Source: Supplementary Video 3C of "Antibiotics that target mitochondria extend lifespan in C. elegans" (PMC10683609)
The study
The authors treat wild-type N2 worms from the young adult stage with compounds that target mitochondria or metabolism, including the antibiotics doxycycline and azithromycin, DPI and vitamin C, and assess survival and ageing markers. Worms are kept at 20°C on agar plates with FUdR (25 µM, stops eggs hatching) and heat-killed E. coli OP50.

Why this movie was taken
It belongs to a set recorded after 19 days of treatment to compare body movement and pumping of the pharynx between groups. From the text, this worm probably received 1 µM doxycycline plus 1 µM azithromycin; the caption gives only the video number and the frames carry no treatment label, so the group is not certain. Single panel, transmitted light on an EVOS imaging system, one worm on a solid plate; no fluorescent marker. Scale bar 200 µm. Frame interval and duration are not stated; many frames are repeats (about 347 distinct of 1040).

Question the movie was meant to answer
What body movement and what pharyngeal pumping, if any, does a worm of this age show under this treatment?

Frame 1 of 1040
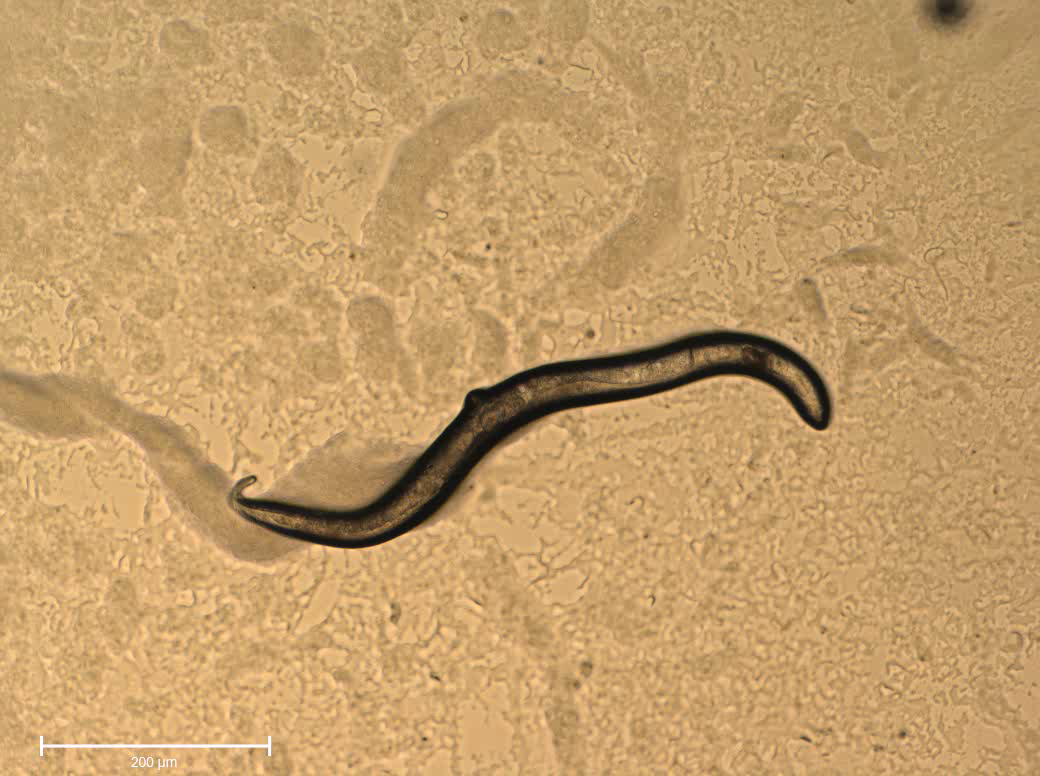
This is an aged *C. elegans* hermaphrodite, and the movie asks how well two of its muscle systems still work. In a healthy worm, motor neurons excite body-wall muscle on one side while GABA neurons relax the other. The resulting bends travel along the body and push it over the agar. The pharynx, a separate muscular pump in the head, contracts rhythmically to draw in bacteria, and its grinder breaks them up before they enter the intestine. Both systems normally decline with age. Doxycycline and azithromycin, the probable treatment, inhibit bacterial-type ribosomes and so may impair mitochondrial translation, which could alter that decline.

The worm lies in a shallow S, with the blunt end probably the head, the narrow, hooked end the tail, and the mid-body bump probably a protruding vulva, common in old worms. The body keeps a smooth outline and curved posture, without obvious collapse. A sinuous track in the bacterial lawn leads up to the tail, suggesting that the worm crawled here earlier. Dark material behind the head tip may mark the terminal bulb or anterior intestine, but the grinder is not clearly resolved. One frame cannot show whether the worm is moving, pumping or even alive.

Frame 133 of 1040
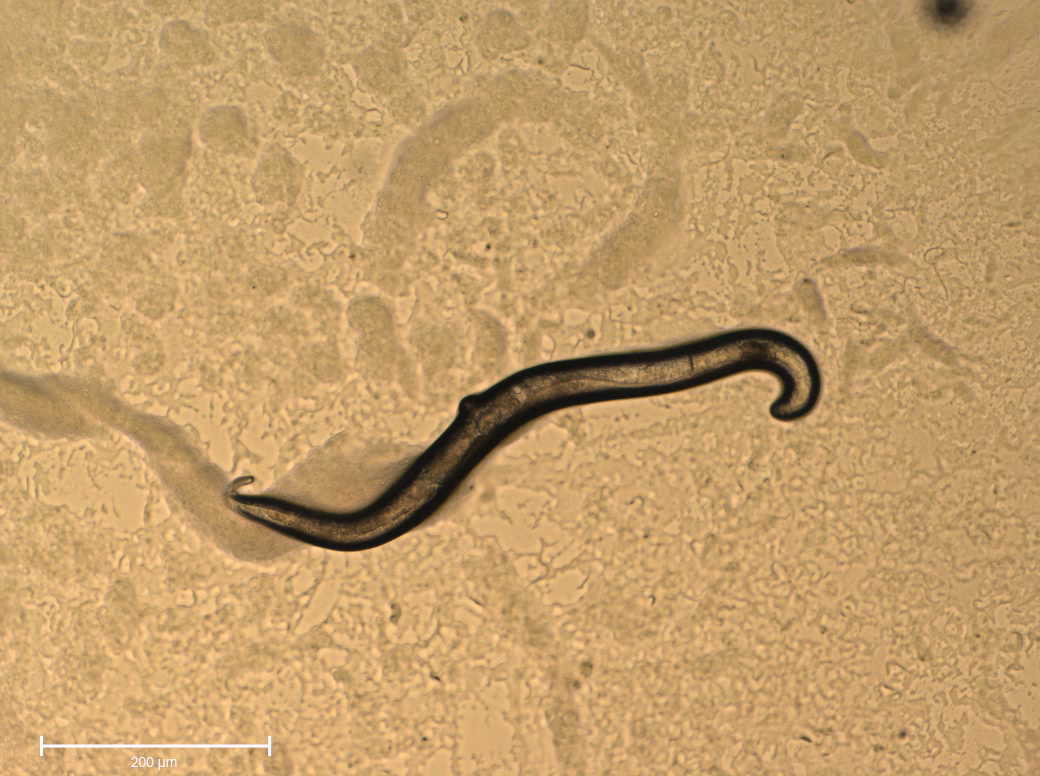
The worm is alive and can still bend its head: the head curls from an open arc into a tight hook. Most of the bend forms by about frame 67, then it tightens only slightly and is held. If the mid-body bump is the vulva, which marks the ventral side, the head is curling dorsally. Dorsal head muscles are therefore probably shortening while ventral ones relax, under control of motor neurons in the nerve ring.

The bend does not travel back along the body. The trunk keeps its S shape, the vulval region shifts only a few micrometres and the tail stays in place, so the worm gains no ground. In other studies, very old worms often keep head movement after crawling fails, but this worm could simply be pausing. Weak trunk muscle or poor motor drive would look the same. Pharyngeal pumping remains unresolved because no grinder movement can be made out.

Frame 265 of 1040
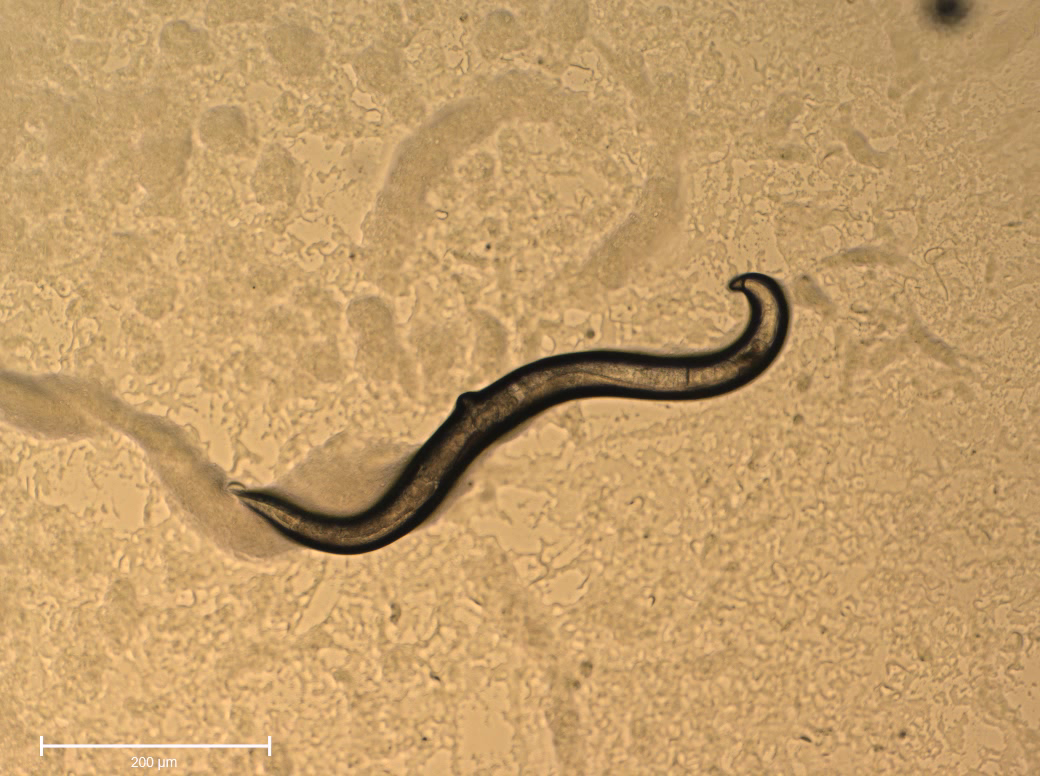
The worm makes a brief reversal and then starts forward, while its head switches from a dorsal to a ventral bend, so both dorsal and ventral neck muscles and their motor neurons still work. The dorsal hook barely opens by frame 155. By frame 177 the neck has begun bending ventrally while the nose still points dorsally. The nose straightens by frame 221 and curls into a ventral hook by frame 265. The change therefore runs from neck to nose, opposite to the usual forward-crawling wave.

The trunk keeps its S shape but slides tailward by about 20 µm up to frame 221, and its dorsal bend spreads headward through the tissue as it does so. That fits a weak reversal, with A-type motor neurons driving bends toward the head, although the straightening head could add a passive push. The trunk then pauses until about frame 243 and moves forward about 20 µm by frame 265, tail included, at up to about 1 µm per frame. This recovers nearly all the lost ground and looks like the start of propulsion, though pull from the curling head cannot be excluded. Net travel is still near zero. Pumping cannot be judged because the grinder is unresolved.

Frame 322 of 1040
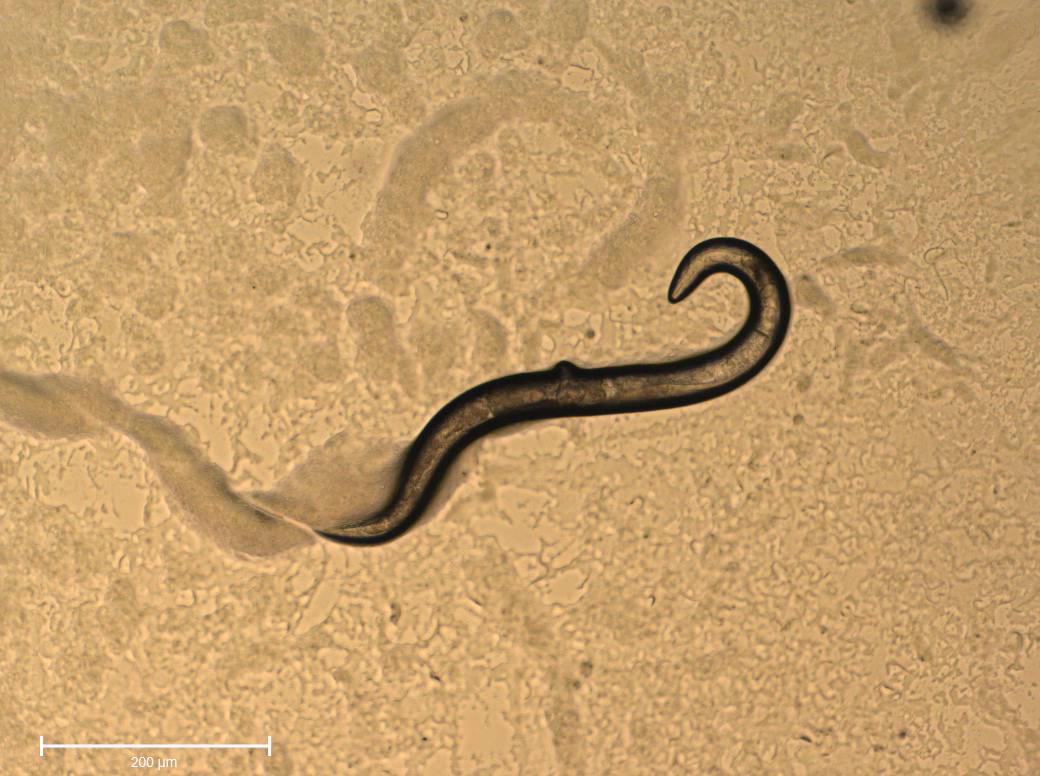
The worm now sustains forward crawling, so the trunk muscles and their motor circuit still work and the early stillness was at least partly a pause. Between frames 265 and 322, the vulva and tail each advance about 80 to 90 µm, at a fairly steady pace. The ventral neck bend stays nearly fixed on the agar while the body slides through it: tissue that lay straight behind the neck takes on the curve, and the tail draws out of the rear bend, leaving a matching groove. Relative to the body, the bends are therefore moving backward, as in normal forward crawling with little slip. The dorsal bend that lay just ahead of the vulva passes behind it at full depth, so dorsal muscle in the mid-trunk can still shorten or hold a bend. B-type motor neurons, probably driven by AVB interneurons and by stretch from the segment ahead, would relay each bend.

The nose unhooks and leads a wider ventral turn, steering the worm back on itself. Pumping remains unresolved.

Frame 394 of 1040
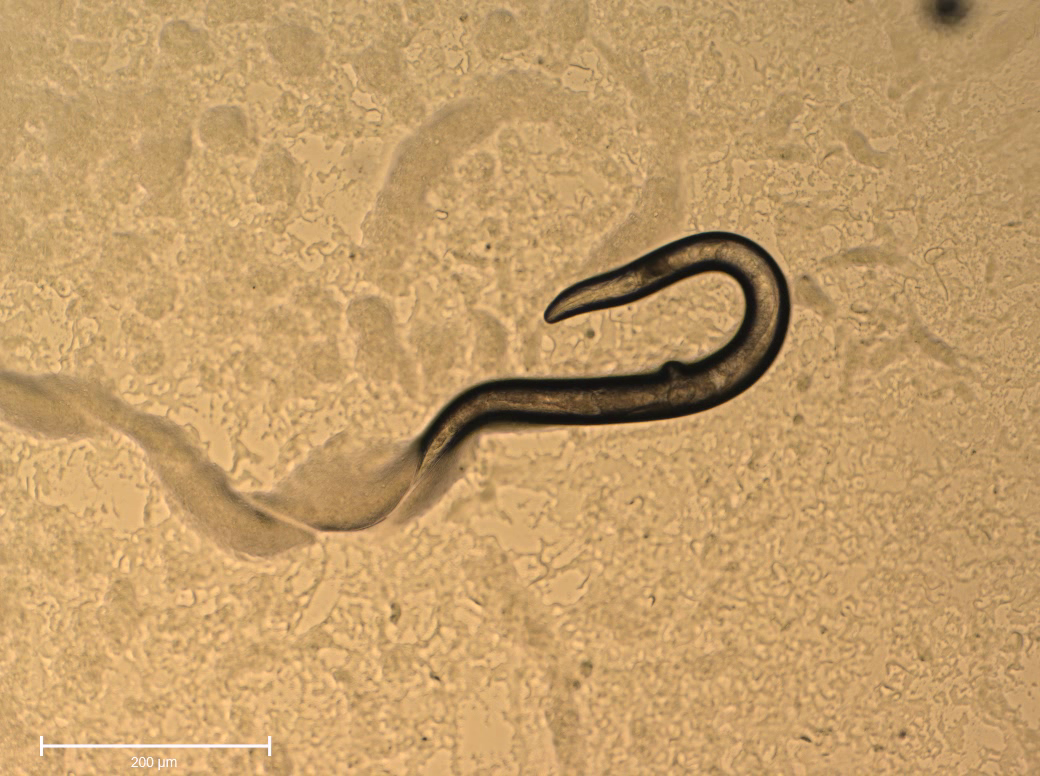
The worm keeps crawling forward, so its trunk is sustaining a propagating wave rather than one isolated push. The vulva advances about 95 µm and starts into the deep ventral bend, which stays nearly fixed on the agar. Successive segments take on the same curve, as expected if motor neurons and stretch feedback hand ventral contraction backward with little slip. The old trunk dorsal bend reaches the tail region without fading, so the relay works on the dorsal side too. The tail follows its groove, but the vulva's advance slows after about frame 358, suggesting weaker propulsion or a lower wave frequency.

The head leads by switching sides. Its ventral hook opens, the nose swings dorsally around frames 358–370, then dips ventrally again by frame 394. Alternating head muscle drive probably seeds a shallow dorsal bend behind the nose. The ventral turn has now nearly reversed the worm's heading.

Pumping remains unresolved: the dark line briefly crossing the nose is probably a liquid-film edge, not a pharyngeal contraction.

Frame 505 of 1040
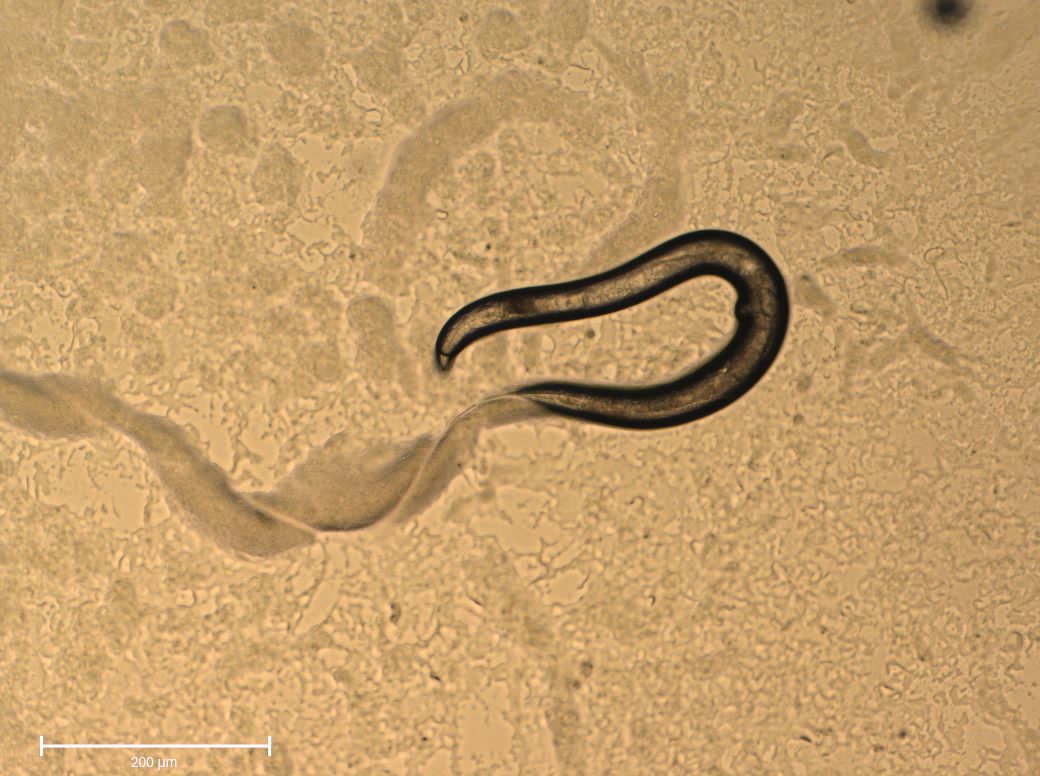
The worm keeps crawling forward, and the shallow dorsal bend begun earlier by the head is now passing back into the trunk. The nose straightens, swings dorsally by about frame 431, then returns to a ventral hook by frame 505, so dorsal and ventral head muscles are still alternating. The dorsal bend behind the nose holds roughly its place on the agar while the terminal-bulb region slides through it. Relative to the body it therefore moves tailward, strengthening the case for a relayed wave rather than isolated head swings. It is much shallower than the ventral bends from the moment it forms, so the head is biased ventrally in this turn.

The body advances about 110 µm along its midline; the vulva, on the inner edge of the fixed ventral bend and nearing its apex, covers only about 80 µm. The tail leaves the last dorsal curve. The midline rate is about a quarter lower than before, so propulsion continues more slowly. Fading motor drive, weaker muscle or drag in this tight turn could each explain that.

Pumping remains unresolved: the dark region travels with the head, but no grinder cycle is visible, and the loop at the nose is probably a liquid-film edge.

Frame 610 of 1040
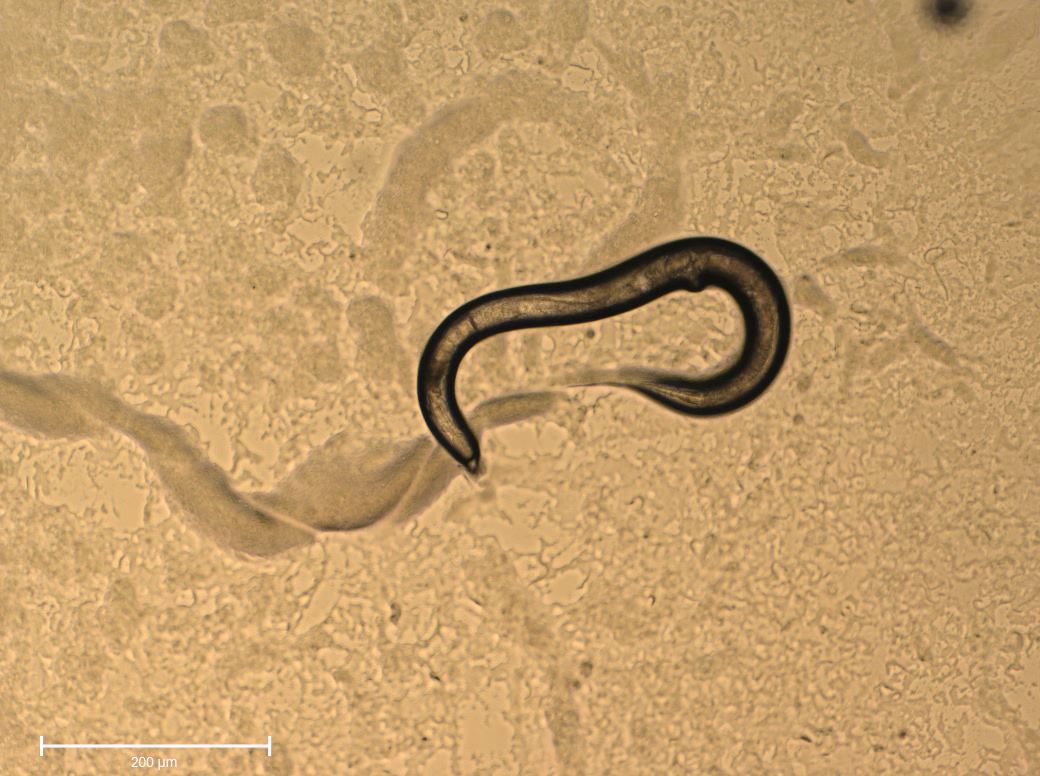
The worm keeps crawling forward, and its head has now seeded a new ventral bend, so the anterior body carries the next half-wave. The nose hooks ventrally until about frame 575, then swings partly dorsally as it continues forward across its old track. Behind it, the neck slides into the ventral curve, while the shallow dorsal bend stays roughly in place on the agar and now holds more posterior trunk. Both bends therefore shift tailward relative to the body, consistent with motor neurons still relaying alternating muscle drive.

The vulva rounds the apex of the old ventral bend as the body advances roughly 80 to 90 µm along its midline. That is again somewhat slower than in the previous stretch, and a little over half the rate when crawling began, so the slowing has gone a step further while the body is folded through its tightest turn. The tail cuts slightly inside its previous path, suggesting some sideways slip, perhaps from weaker posterior grip or simply passive trailing.

Pumping remains unresolved: a thin cross-line behind the dark region travels with the tissue, but no grinder motion is visible.

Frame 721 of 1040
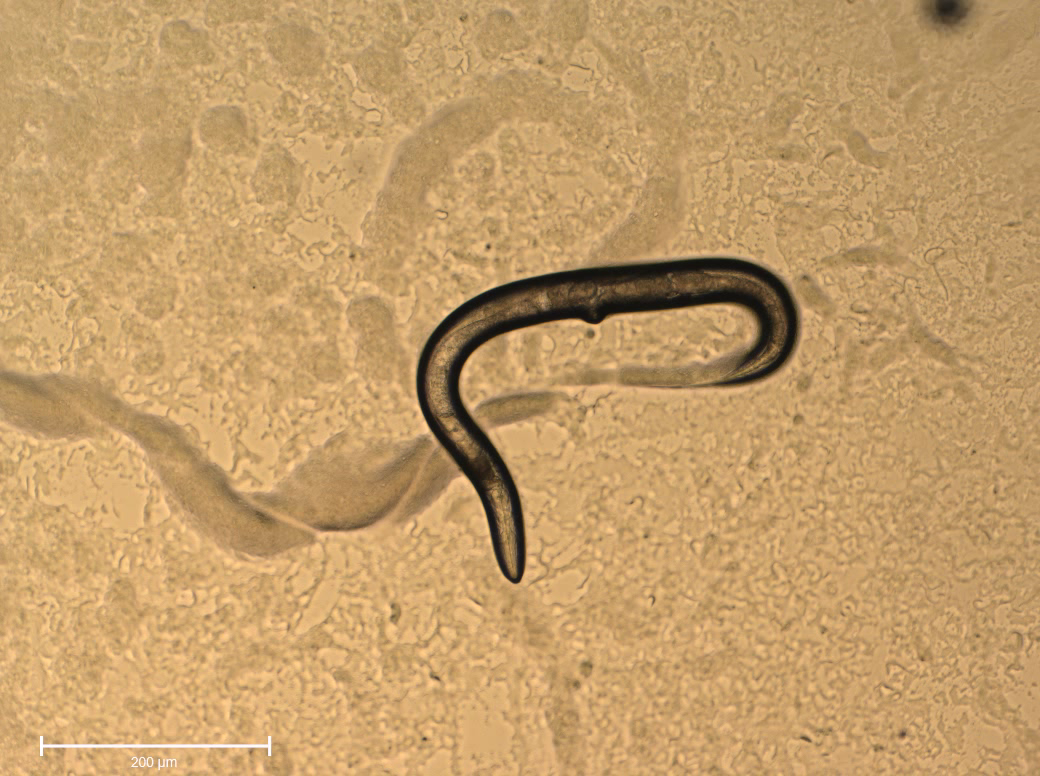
The worm keeps crawling forward and its head starts another dorsal half-wave, while the older, shallow dorsal bend fades to nearly straight as it passes the vulva. The nose stays ventral through about frame 647, then swings dorsally and by frame 703 leads a clear dorsal curve beyond the old track, before easing slightly back by frame 721. Behind it, the dark region and cross-line slide through the anterior ventral bend, which holds its place on the agar.

The trunk between the two ventral bends straightens, and the limbs of the rear bend draw closer together as posterior tissue slips sideways. The relay is therefore not fully faithful for this bend. A fixed weakness of trunk dorsal muscle is a poor explanation, because the first dorsal bend ran to the tail at full depth. This one was already shallow at the head, so a ventral steering bias, or mechanical straightening by the tight loop, fits better. Propulsion still works: the vulva advances about 90 µm, fastest around frames 647–665 and slowing towards frame 721.

The dark region is probably the anterior intestine: with the head straighter, the pharyngeal lumen and the terminal bulb, with a dark grinder, can be made out just in front of it. No clear grinder movement is seen, but pumping cannot be excluded.

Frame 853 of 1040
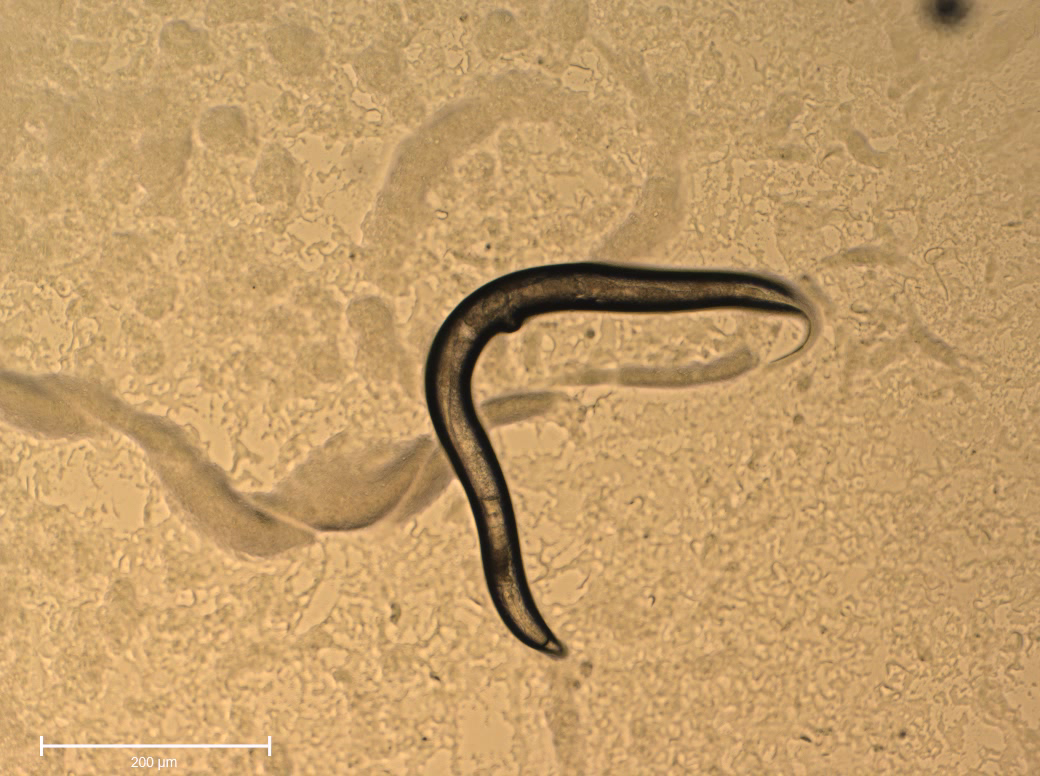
The worm keeps crawling forward, and its ventral rear bend now runs off the tail as an ordinary half-wave would. The trunk slides out of that bend until only the whip-like tail tip, still in its groove, keeps the curve. The anterior ventral bend stays nearly fixed on the agar while the vulva advances about 75 µm into it. Advance is slow around frames 765–809, then quickens by frame 831 as the rear bend opens, perhaps because leaving the tight turn reduces drag.

The head still alternates: the nose hooks dorsally by frame 743, then swings ventrally into a hook by frame 853. The dorsal bend behind it stays near its place on the agar but flattens. The rear trunk, once free of the loop, is almost straight with only a faint dorsal curve, so the older dorsal half-wave is strongly weakened rather than clearly lost. Weak dorsal drive in this turn and a ventral steering bias both remain possible.

The grinder is now resolved as a dark spot in the terminal bulb. From about frame 779 on, it keeps its place relative to the front of the intestine to within about 1 µm, with no visible contraction. Pumping may therefore be absent or rare in this stretch, but brief contractions could fall between images, so it is not excluded.

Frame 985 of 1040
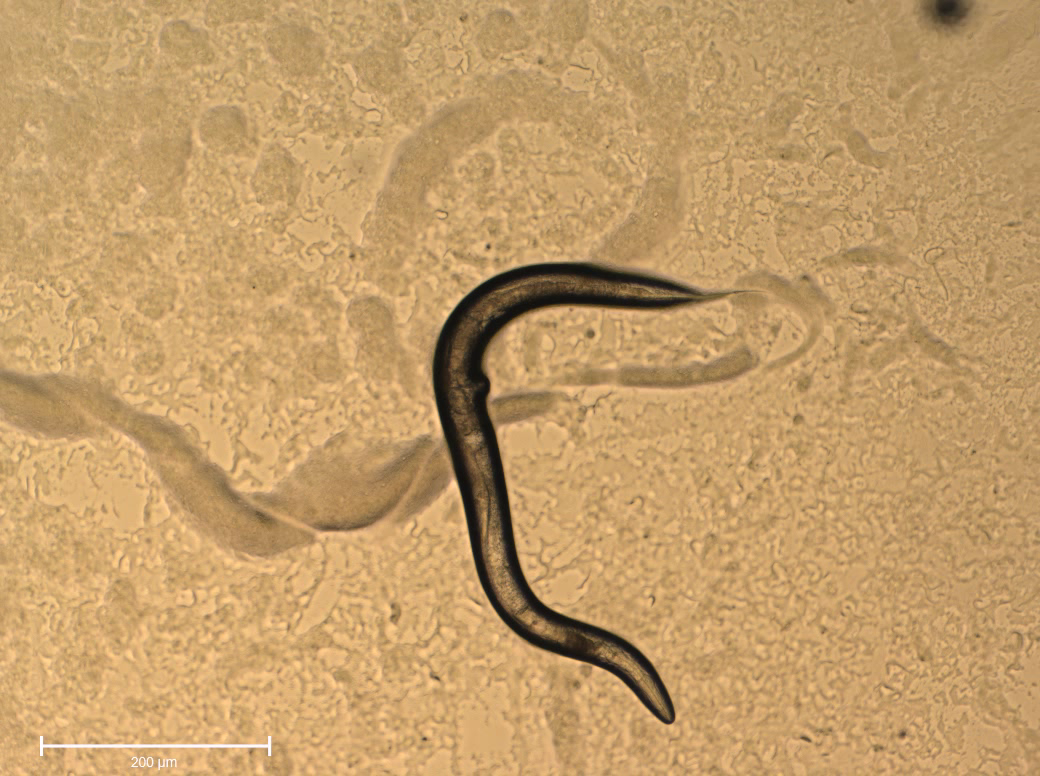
The worm keeps crawling forward, turning its latest ventral head hook into a new neck bend. The nose stays ventral through about frame 919, then swings dorsally by frame 963 and leads away in a shallow dorsal curve. The dark region and cross-line slide through the new ventral bend, which holds roughly its place on the agar, so alternating head muscle drive is still seeding half-waves that pass into the anterior body.

The body advances about 85 µm along its midline, slowest around frames 897–941; the vulva, on the inner edge of the older ventral bend, covers less. The tail tip leaves its hook and straightens, leaving an empty groove, so that half-wave has fully run off.

Between the two ventral bends, the dorsal curve flattens until that trunk is almost straight, the second dorsal bend to weaken and this time without a tight loop. Behind the vulva, a faint dorsal curve persists and drifts tailward, so the dorsal half-wave is relayed at low amplitude. That fits weak dorsal drive during this ventral turn, or a ventral steering bias, better than failure of the relay. Ventral bends persist, so whole-body paralysis is not the limit.

Pumping remains unresolved because no grinder cycle is visible.

